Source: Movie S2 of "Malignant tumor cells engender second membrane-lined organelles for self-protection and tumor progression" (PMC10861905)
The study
The authors grow human cancer cell lines in a commercial 3D culture matrix and also stain patient tissue sections. They study a membrane that they describe outside the plasma membrane of cancer cells. They call it a cytocapsula, or a cytocapsular tube where it is tube-shaped.

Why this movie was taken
It is one of two movies (S1 and S2) used to look at the mechanics of cytocapsula growth in culture. It shows a tumorsphere of Bxpc3 human pancreas cancer cells inside a large, roughly spherical enclosure that the authors call an enlarged cytocapsula; they call the fluid-filled space inside it the lumen. The authors chose examples with a wide gap between the tumorsphere edge and the enclosing membrane. Imaging is inverted bright field, in a single panel. No fluorescent marker or drug treatment is mentioned, so the colours do not report any molecule. No clock or scale bar is visible in the two frames seen, and frame interval, total duration and pixel size are not stated in the text available. The paper does not label individual structures in these frames.

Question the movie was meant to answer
What can be seen in the space between the tumorsphere and the enclosing membrane, and does anything there move or change over time?

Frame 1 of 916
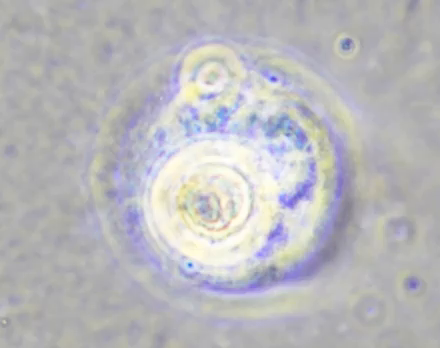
Bxpc3 pancreatic cancer cells, an epithelial adenocarcinoma line, proliferate in 3D matrix as cohesive tumorspheres. The authors propose that these cells also build a membrane outside their plasma membranes, the cytocapsula, which can enlarge around a fluid-filled lumen. If so, its growth would need both added membrane and water or secreted material entering the lumen, and the movie asks whether anything in that space moves.

At the start, the enclosure is already expanded and rounded, as expected of a boundary under roughly even tension. The large refractile body, probably the tumorsphere, sits off-centre, so the space is narrow on one side and wide on the other. A smaller round body bulges at the periphery; it could be a separate cell, a bleb or a vacuole. The space between is not empty: fine granules and irregular clumps crowd the wide side and the region beneath the small body. They could be vesicles, secreted aggregates or debris from dying cells.

Contrast here comes from refraction, so some concentric rings are probably optical and do not count membranes. Individual cells cannot be resolved, and a swollen, vacuolated cell with granular cytoplasm would look similar. One frame cannot show whether the granules are free; jitter would suggest Brownian motion in thin fluid, while sustained directed travel would suggest flow or active transport.

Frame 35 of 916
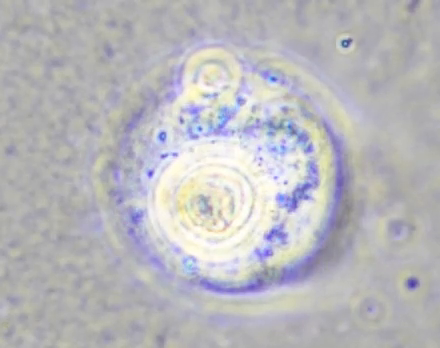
The enclosed system shows no clear biological change over this interval: the tumorsphere, the small peripheral body and the surrounding boundary keep their size and arrangement. Granules now look sharper and more numerous from about frame 29, but particles outside the enclosure sharpen at the same time, so this is a focus shift and not a burst of secretion.

The new plane does show how the contents are organised. The clumps resolve into clusters of small, discrete granules, and scattered single granules and a few larger round ones lie beside the tumorsphere. They could be vesicles, lipid droplets or cell fragments; refraction cannot tell these apart.

The main clusters hold their shape and place, with no sign of bulk flow. They may be stuck to each other or to a surface, or held in a gel or in the cytoplasm of a vacuolated cell. Free granules could still be jittering, since blur hid single particles until now and the time between frames is unknown.

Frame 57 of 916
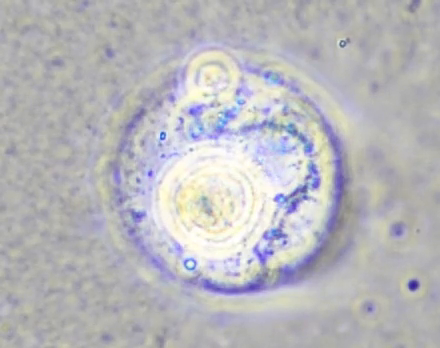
The enclosed system again shows no clear growth or transport, but a continuing focus change reveals how its contents are partitioned. Particles outside the enclosure change sharpness too, so the fine granules that fade beside the tumorsphere probably left the focal plane and were not absorbed or dispersed.

In this plane, the granule clumps join into an arched band around a smooth, rounded clear area next to the tumorsphere, and a thin granular strand links the band to the lower clusters. The granules could be coating the surface of a clear, fluid-filled compartment or be packed into the material between such compartments. Cytoplasm squeezed between large vacuoles would look much like this, so the vacuolated-cell alternative gains some weight without excluding secreted aggregates in a lumen.

Several isolated granules beside the tumorsphere also stay in place. That makes free drift in thin fluid less likely for them and favours attachment or a viscous, gel-like medium, though the elapsed time may be very short.

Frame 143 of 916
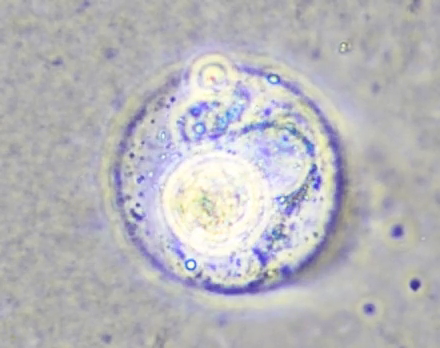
Loose granules on the tumorsphere's narrow side are jostling while the enclosure and its larger contents stay still. Focus is steady from about frame 77 to 139, yet in that stretch these granules change spacing and close pairs swing round, merge in view or separate, with no shared drift. The boundary, the clusters and particles outside barely move. Undirected motion in fluid fits best; it is probably thermal, although in living cytoplasm motor proteins can also drive particles in random directions (PMC10939199).

Mobility is uneven. A bright granule beside the granular body under the small peripheral one keeps its place, so my preference for attachment or a stiff medium holds for some granules only. Dark granules also resolve near the enclosing boundary on the narrow side.

Focus shifts just after the last note and again near the end, altering particles outside too, so the smaller-looking rings of the tumorsphere and peripheral body are not shrinkage. At this depth the clear area beside the tumorsphere has a thin, smooth edge that continues across a gap in the granule band. This favours a real interface, such as a vacuole membrane or the surface of a fluid or gel droplet, with granules gathered outside it. The granules beneath the small body also sit within a rounded outline, so the space is probably subdivided. Vacuolated cytoplasm and a lumen holding several bodies both remain possible.

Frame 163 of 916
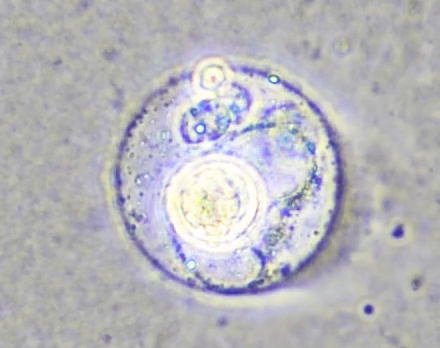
The enclosed system still shows no growth or granule transport; a further focus shift, which also blurs or sharpens particles outside, shows that the space is divided into more compartments than one plane suggested.

Beneath the tumorsphere, a second smooth, rounded clear area now has a distinct curved edge, with dark material along it much like the granule band around the first. The granular body under the small peripheral body resolves into a closed, curved, two-lobed outline with granules inside it. The contents therefore seem to include both clear compartments with granules at their margins and at least one granule-filled compartment, possibly a cell, a cell fragment or a large vesicle. This repeated pattern fits granular material squeezed between fluid-filled vacuoles, and fits less well with a single open lumen, although several bodies packed inside a lumen could look the same.

The main clusters and the granules inside the two-lobed body keep their places. Focus keeps moving through most of this interval, so changes among the loose granules on the tumorsphere's narrow side cannot be separated from depth here.

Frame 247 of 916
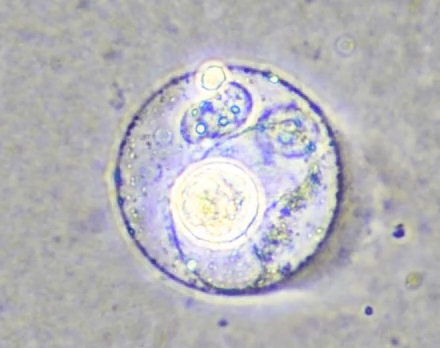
Loose granules on the tumorsphere's narrow side keep jostling through two stretches of nearly steady focus, about frames 167 to 195 and 205 to 241. They change spacing with no shared direction, while the boundary, the inclusions and the clusters hold their places and the enclosure does not grow. Undirected motion in fluid beside fixed material again fits best. Two focus steps, which also alter particles outside, turn some of these granules from dark to bright and reveal more of the architecture.

The body beneath the small peripheral one, which I called two-lobed, now reads as one bean-shaped compartment holding several discrete, round, refractile vesicles or droplets. The upper part of the granule band resolves into a second rounded body with similar inclusions, so that part is probably not just a coating on the clear area. Both could be vacuolated cells, cell remnants or large multivesicular compartments.

A thin strand passes between the bean-shaped body and the tumorsphere, and a sharp line runs along the tumorsphere's opposite flank toward the boundary. Together they may outline an inner envelope, making the two "clear areas" parts of one larger compartment. That strengthens the case for internal partitions, but it cannot distinguish a subdivided lumen from vacuolated cytoplasm.

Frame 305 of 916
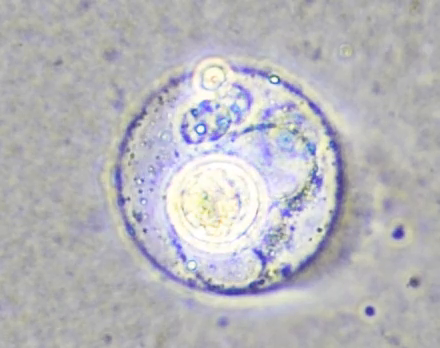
The enclosed system shows no growth or flow, but its contents behave in two ways. The focus went one way and came back, which works as a control: the boundary, the granule clusters, the strand and the larger round inclusions reappeared in the same places, whereas the loose granules on the tumorsphere's narrow side came back in a different pattern. Depth alone does not explain that, so these granules are still jostling in fluid while the larger contents are held in place.

The second rounded body closed into a complete ring with several round inclusions, then faded as the smooth-edged clear area and its granule band returned over the same spot. The two therefore probably lie at different depths, so my earlier reading of the body as the upper part of the band was too simple.

The bean-shaped body now looks pinched into two lobes. This tracks the focus, so it is not division; it could be one folded compartment or two touching ones. Granules on the tumorsphere's narrow side appear bright and dark together, so they probably span several depths of the fluid.

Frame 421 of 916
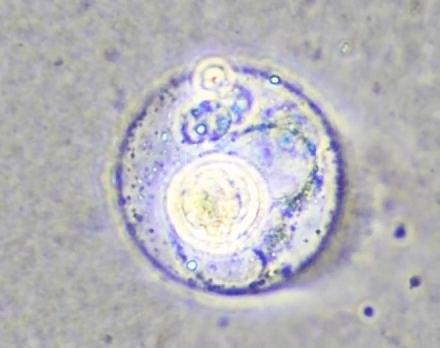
The loose granules on the tumorsphere's narrow side keep rearranging, now over a long stretch of nearly steady focus from about frame 313. The boundary, the bean-shaped body's inclusions, the strand and the main clusters stay sharp and in place, yet the neighbouring bright and dark granules form a different pattern. One dark granule can be followed throughout. From the gap above the tumorsphere it moves in under the bean-shaped body, turns back toward the boundary, then approaches again and ends at that body's edge. Its net shift is about 6% of the enclosure's diameter, roughly a third of the path it covered.

Nearby granules do not stream together and this one reverses, so undirected motion in fluid is the simplest explanation; some granules probably also drift in and out of the focal plane. It moves more persistently than its neighbours for short stretches, so weak local flow or transport cannot be excluded for this one. The contents thus combine mobile granules with others held in clusters or compartments.

Mobile granules fit a fluid lumen, but granules also jostle in the dilute cytoplasm of a swollen or dying cell. The enclosure does not visibly grow.

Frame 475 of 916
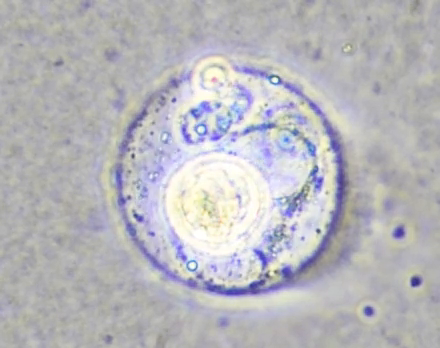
The loose granules on the tumorsphere's narrow side keep shuffling, with small changes in spacing and no shared direction. This again fits thermal jostling in fluid better than flow or motor-driven transport, and no granule can be followed on a sustained path this time. Mobility is uneven even here: a bright granule beside the bean-shaped body stays put while its neighbours rearrange, so it is probably attached or in a stiffer pocket. It gradually looks double, which could be two touching granules or an effect of depth, so I would not call it division.

The bean-shaped body's inclusions, the strand and the main clusters hold their places, and the boundary does not visibly expand. Near the end, focus shifts slightly, so newly sharp dark granules are not evidence of secretion. The contents still look like a fluid region beside more constrained compartments, which either a lumen or a swollen, vacuolated cell could provide.

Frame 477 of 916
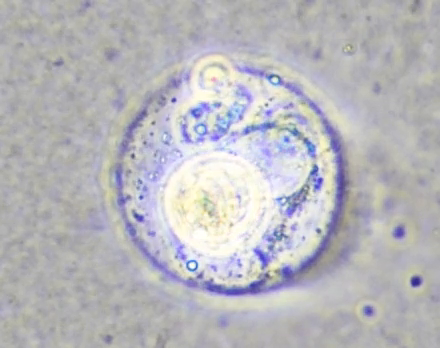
The enclosed system shows no growth, flow or directed granule traffic over these two frames. The abrupt, simultaneous changes in the tumorsphere's rim, the bean-shaped body and the granule clusters fit another small focus step, so the broader bright rim of the tumorsphere is not evidence of swelling.

The new plane helps with two inclusions. The round one at the upper edge of the smooth clear area loses its surrounding ring but keeps its dark centre in place, so that ring was probably diffraction around a small granule and not the membrane of a large vesicle. The bright granule that had begun to look double beside the bean-shaped body now looks like a small clump of rings at the same spot, which favours touching granules or vesicles over division.

More small ring-like granules appear beside the tumorsphere, probably brought into focus and not newly released. Two frames are too few to separate their thermal jostling from this focus change.

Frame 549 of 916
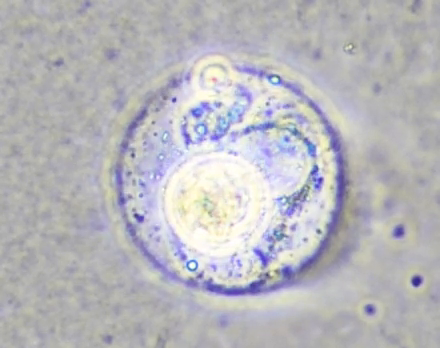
Small ring-like granules between the tumorsphere and its narrow-side boundary keep shuffling, changing their spacing with no shared direction. Thermal motion in fluid remains the simplest explanation, although changes in depth probably account for some that fade.

Mobility differs over short distances. The bright body beside the bean-shaped compartment keeps its place and stays elongated while smaller granules below it rearrange. It now reads more simply as two touching granules or vesicles than as the clump of rings I described last time, and it does not separate, so there is still no sign of division. Several dark granules and a dark clump near the boundary also hold position, perhaps attached to its inner surface or caught in stiffer material.

The bean-shaped compartment's inclusions, the strand and the main clusters stay put, and the boundary does not visibly expand. Their sharpening at the end is a small focus change. Lumen and swollen cell both remain possible.

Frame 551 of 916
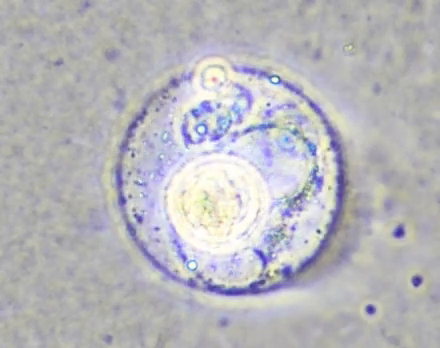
The enclosed system shows no growth, flow or directed granule traffic over these two frames. The tumorsphere's rim, the granule band and the lower clusters all change at once, which fits another small focus step, so the narrower rim is not shrinkage and the finer texture of the clusters is not dispersal.

This plane strengthens the case for internal partitions. The clear area beneath the tumorsphere regains a smooth, curved edge, and the dark crescent beside the lower cluster now lies along it. The crescent is therefore probably part of that interface, or material pressed against it, and not a free clump. The granule band again follows the rounded edge of the larger clear area, as expected if granular material is squeezed between fluid-filled compartments.

The bean-shaped compartment's two lobes look more continuous here, favouring one folded body over two touching ones. Small differences among the narrow-side granules cannot be separated from the focus change.

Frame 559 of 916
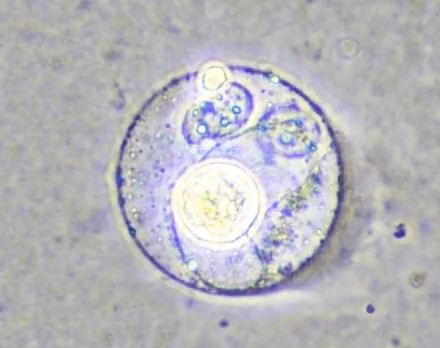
The enclosed system shows no growth, flow or granule traffic; a stepwise focus change, which also alters particles outside, instead shows how its compartments connect. The bean-shaped body now has a nearly continuous outline around separate, round inclusions, so it is probably one compartment, and its earlier pinched look came from depth. The second rounded body closes into a ring with inclusions again at the same site, which supports a persistent vacuolated cell, cell remnant or multivesicular compartment lying at another depth from the smooth clear area.

The strand now runs from that second body to the tumorsphere's edge, roughly in line with the sharp line that follows its flank to the boundary. This strengthens the case for an inner envelope, with the tumorsphere and the clear areas on one side and the bean-shaped body and loose, jostling granules on the other. Such a partition could explain the uneven mobility, but it could be a membrane within a lumen or a large vacuole's edge in a swollen cell.

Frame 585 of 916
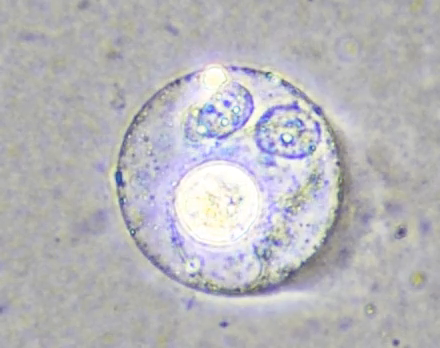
Loose granules on the tumorsphere's narrow side keep jostling while focus is nearly steady, about frames 565 to 581, and the enclosed system shows no growth, flow or directed transport. Two focus steps, one early and one at the end, also alter particles outside, so the thinner boundary, the fading strand and the tumorsphere's changed rim are not biological events.

The second rounded body now has a complete, smooth outline around several refractile inclusions, all in their earlier places. It is therefore a discrete compartment, perhaps a vacuolated cell, a cell remnant or a large multivesicular body. The bean-shaped body's upper lobe acquires its own closed oval edge while the lower lobe fades outside it. This reopens the possibility of two overlapping compartments, so my last note favoured a single one too firmly.

The boundary looks beaded with granules at this depth, especially beneath the tumorsphere, as if some adhere to its inner surface. Attachment there would help explain why some granules stay put while others jostle. Neither the lumen nor the swollen-cell reading is excluded.

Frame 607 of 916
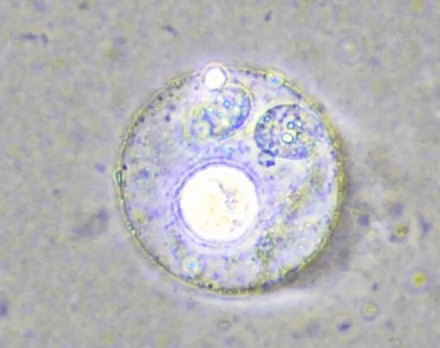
The enclosed system shows no growth or directed transport; at least two focus steps, the last near the end, account for the tumorsphere's smaller-looking disc and the boundary's switch from dark to bright. The dark granules newly sharp near the boundary on the narrow side, above the tumorsphere, are therefore not evidence of secretion.

The second rounded body keeps its largest inclusion in place while its far edge fades, as expected of a body with depth lying at a tilt or curving out of the plane. A small cluster of granules or vesicles resolves against its lower edge, where a faint dark spot already sat, so it is probably attached there and not newly budded.

Small dark granules in the clear area between the granule band and the boundary change spacing even between focus steps, without streaming. They are probably jostling, so fluid lies on this side too. This gap is outside the proposed inner envelope, like the narrow side, so its mobile granules are compatible with a partition that separates mobile from immobile material.

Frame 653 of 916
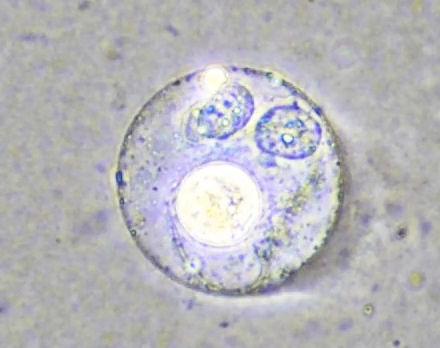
The enclosed system still shows no growth, flow or directed transport. Two focus steps, one midway and one near the end, also sharpen or blur particles outside, so the tumorsphere's broader disc and the darker boundary are not swelling or membrane thickening.

Between those steps, about frames 627 to 649, loose granules on the tumorsphere's narrow side keep jostling, and those between the granule band and the boundary do so over shorter distances. Granules along the boundary and the inclusions of both bodies hold position, as expected if attached or confined.

This depth gives the clearest view yet of two discrete bodies. The second rounded body has a complete smooth oval edge around its inclusions, and the bean-shaped body's upper oval is likewise closed, with a fainter, partly overlapping lobe beside it. Vacuolated cells or cell remnants seem likelier for these than simple secreted aggregates, which weakens the idea that the whole enclosure is one swollen cell, although large multivesicular compartments remain possible. A fine line runs from the tumorsphere's flank past a fixed round inclusion to the boundary, and the clear area beneath regains its curved edge, supporting an inner membrane or fluid interface.

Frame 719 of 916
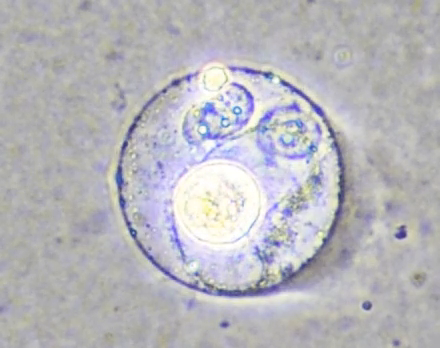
The enclosed system again shows no growth, flow or directed transport. Focus moves one way, returns and then passes to the other side, sharpening particles outside, so the boundary's change to a thick dark rim is not membrane being added. As focus returns midway, the granule band, the fixed round inclusion and both vacuolated bodies reappear in place, while the fine granules between band and boundary look differently spaced. That fits thermal jostling in fluid around attached material, although the planes may not match exactly.

At the final depth, the bean-shaped body's lower lobe sharpens and shares an outline with the upper one, with no clear wall between them. One folded, vacuolated body again seems likelier than two overlapping ones.

The strand passes under this body to the tumorsphere's edge, roughly continuing the line along its flank. Its return at this depth supports a persistent sheet or fold, but not whether it is a membrane within a lumen or a vacuole's edge.

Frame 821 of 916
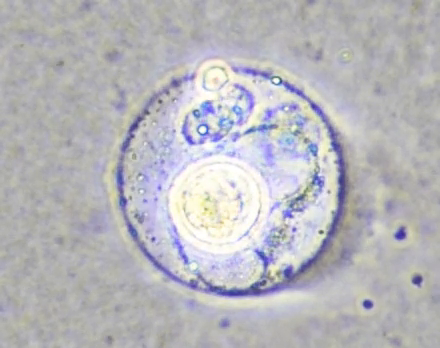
The enclosed system shows no growth, flow or directed transport, although focus stays nearly constant from about frame 736 to 804. In that window the boundary, the bean-shaped body's inclusions, the strand and the granule band hold their places, while loose granules on the tumorsphere's narrow side change spacing without streaming. Those between the band and the boundary move less and stay near their starting places, as if in a tighter or more viscous space. Undirected jostling in fluid beside attached material still fits best. The tumorsphere's broader bright rim comes from focus steps before and after.

The area beneath the tumorsphere is not as clear as I described. Small bright granules resolve inside its curved edge, but they stay as still as the inclusions of the two vacuolated bodies, so they are probably attached or in a stiff medium. This sheltered compartment therefore differs from the jostling fluid outside it.

At this depth the strand arches past the second vacuolated body and lines up with the granule band, while the opposite flank line reaches the boundary at the fixed round inclusion. This supports an inner envelope around the tumorsphere with granules along its outer side. It could be a membrane within a lumen, or the edge of a large vacuole in a swollen cell.

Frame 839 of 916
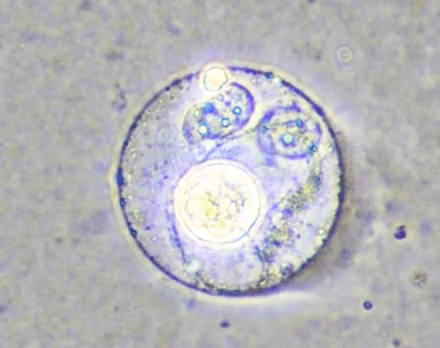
The enclosed system shows no growth, flow or directed transport. Until about frame 833 focus drifts only slightly; the clusters, strand and boundary keep their places while loose granules on the tumorsphere's narrow side go on jostling. A larger focus shift then runs to the end and also blurs or sharpens particles outside, so the tumorsphere's narrower rim and the thinner, beaded boundary are not shrinkage or remodelling.

One granule between the granule band and the boundary turns from dark to bright without evident travel. It is probably attached or in a stiff medium, and its reversal with focus confirms that bright and dark granules need not be different materials.

The second vacuolated body regains its closed outline and inclusions over the upper part of the smooth clear area, whose edge fades there. The strand, which arched toward the granule band at the previous depth, now runs from this body beneath the bean-shaped one to the tumorsphere's edge. A line whose visible course changes with depth fits a curved sheet better than a filament, with the vacuolated body probably pressed against it. Whether that sheet is a membrane in a lumen or a vacuole's edge remains open.

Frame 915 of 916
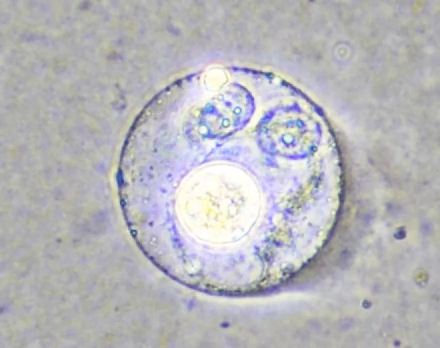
The enclosed system ends much as it began, with no visible growth, flow or directed transport. Early focus steps also change particles outside, so the thinner boundary and the fading outer part of the strand are not remodelling. Once focus settles, from about frame 877, loose granules on the tumorsphere's narrow side still change spacing without streaming. Two dark granules there look single, then double, then single again around nearly the same spot, as expected if close neighbours jostle in fluid or overlap in depth.

A granule on the boundary changes from a dark spot to a ring without moving, and the inclusions of both vacuolated bodies stay put, which again fits attachment or confinement. The line along the tumorsphere's flank now looks like a patchy row, probably granular material on the proposed inner envelope.

The space therefore contains jostling granules beside fixed material and discrete, probably cellular bodies. That fits a partitioned lumen, but neither its membrane's origin nor its growth mechanism is shown, and a swollen, vacuolated structure is not excluded.

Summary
Bxpc3 cells grow as cohesive tumorspheres. The authors propose that an extra-plasma-membrane cytocapsula surrounds them and a fluid-filled lumen. Here the enclosure is already expanded at frame 1 and does not measurably grow: wherever its edge is sharp enough to compare at matched depth, its radius stays the same to within about 0.2%. Most apparent swelling, thinning or secretion tracks focus steps.

The changing depth reveals a partitioned interior: a tumorsphere, a small peripheral body, two vacuolated bodies with round inclusions (clear by frames 247 and 607), clear compartments edged by granules, and a possible inner sheet. Loose granules on the tumorsphere's narrow side jostle whenever focus is steady and they can be resolved, from about frame 77 to the end. Those between the granule band and the boundary move over shorter distances. The boundary granules, both bodies' inclusions, the main clusters and the granules beneath the tumorsphere stay put. Undirected motion in fluid beside attached or confined material explains this best. A swollen, vacuolated cell has become less likely but is not excluded. Frame interval and scale are unknown, so no rates follow.

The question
The movie answers partly. The space between tumorsphere and boundary holds loose granules, granule clusters, boundary-associated granules, a strand and two larger inclusion-filled bodies (frames 247, 549, 607 and 915). Something does move: small granules on the tumorsphere's narrow side rearrange in every stretch of steady, sharp focus, for example frames 77 to 139, 205 to 241, 313 to 469, 736 to 804 and after 877. They share no drift. One dark granule, followed from about frame 307 to 421, ends against the bean-shaped body but turns back on the way, so it gives no clear case of transport.

In the caption of companion movie S1 the authors describe particles that leave the tumorsphere, move randomly in the lumen and join the enclosing membrane. Random motion is seen here too. No detachment from the tumorsphere or fusion with the boundary is visible, and the pattern of granules along the boundary remains largely the same between frames 241 and 803. The movie therefore supports particle-bearing fluid, but does not identify the particles, establish a cytocapsular membrane or show how it enlarges.

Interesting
1. Two inclusion-filled bodies persist outside the tumorsphere (frames 247, 607, 915). They could be shed, vacuolated cells, dying remnants or multivesicular compartments. Their persistence is well supported; their identity is not. DNA, membrane, lipid and viability dyes with confocal sectioning would separate these options.

2. Mobility varies over short distances: loose granules jostle while a bright neighbour, boundary granules and inclusions stay fixed. This could reflect attachment, gel or separate compartments. I am confident of the difference, because it is present at steady focus, but not of its cause. Random motion need not be thermal: in cytoplasm, motors can also move particles in random directions (PMC10939199). Calibrated tracking in fixed versus ATP-depleted samples would distinguish these, and injected beads would report viscosity.

3. A strand and flank line, with granules along parts of them, suggest an inner sheet around the tumorsphere (frames 247, 549, 915). The mobile granules lie outside it, and those beneath the tumorsphere, inside it, are still, as a partition would predict. It could be a second membrane, a matrix layer or a vacuole's edge. My confidence is low to moderate. Membrane and matrix labels, electron microscopy and dye injected on one side would test its nature and whether it is a barrier.

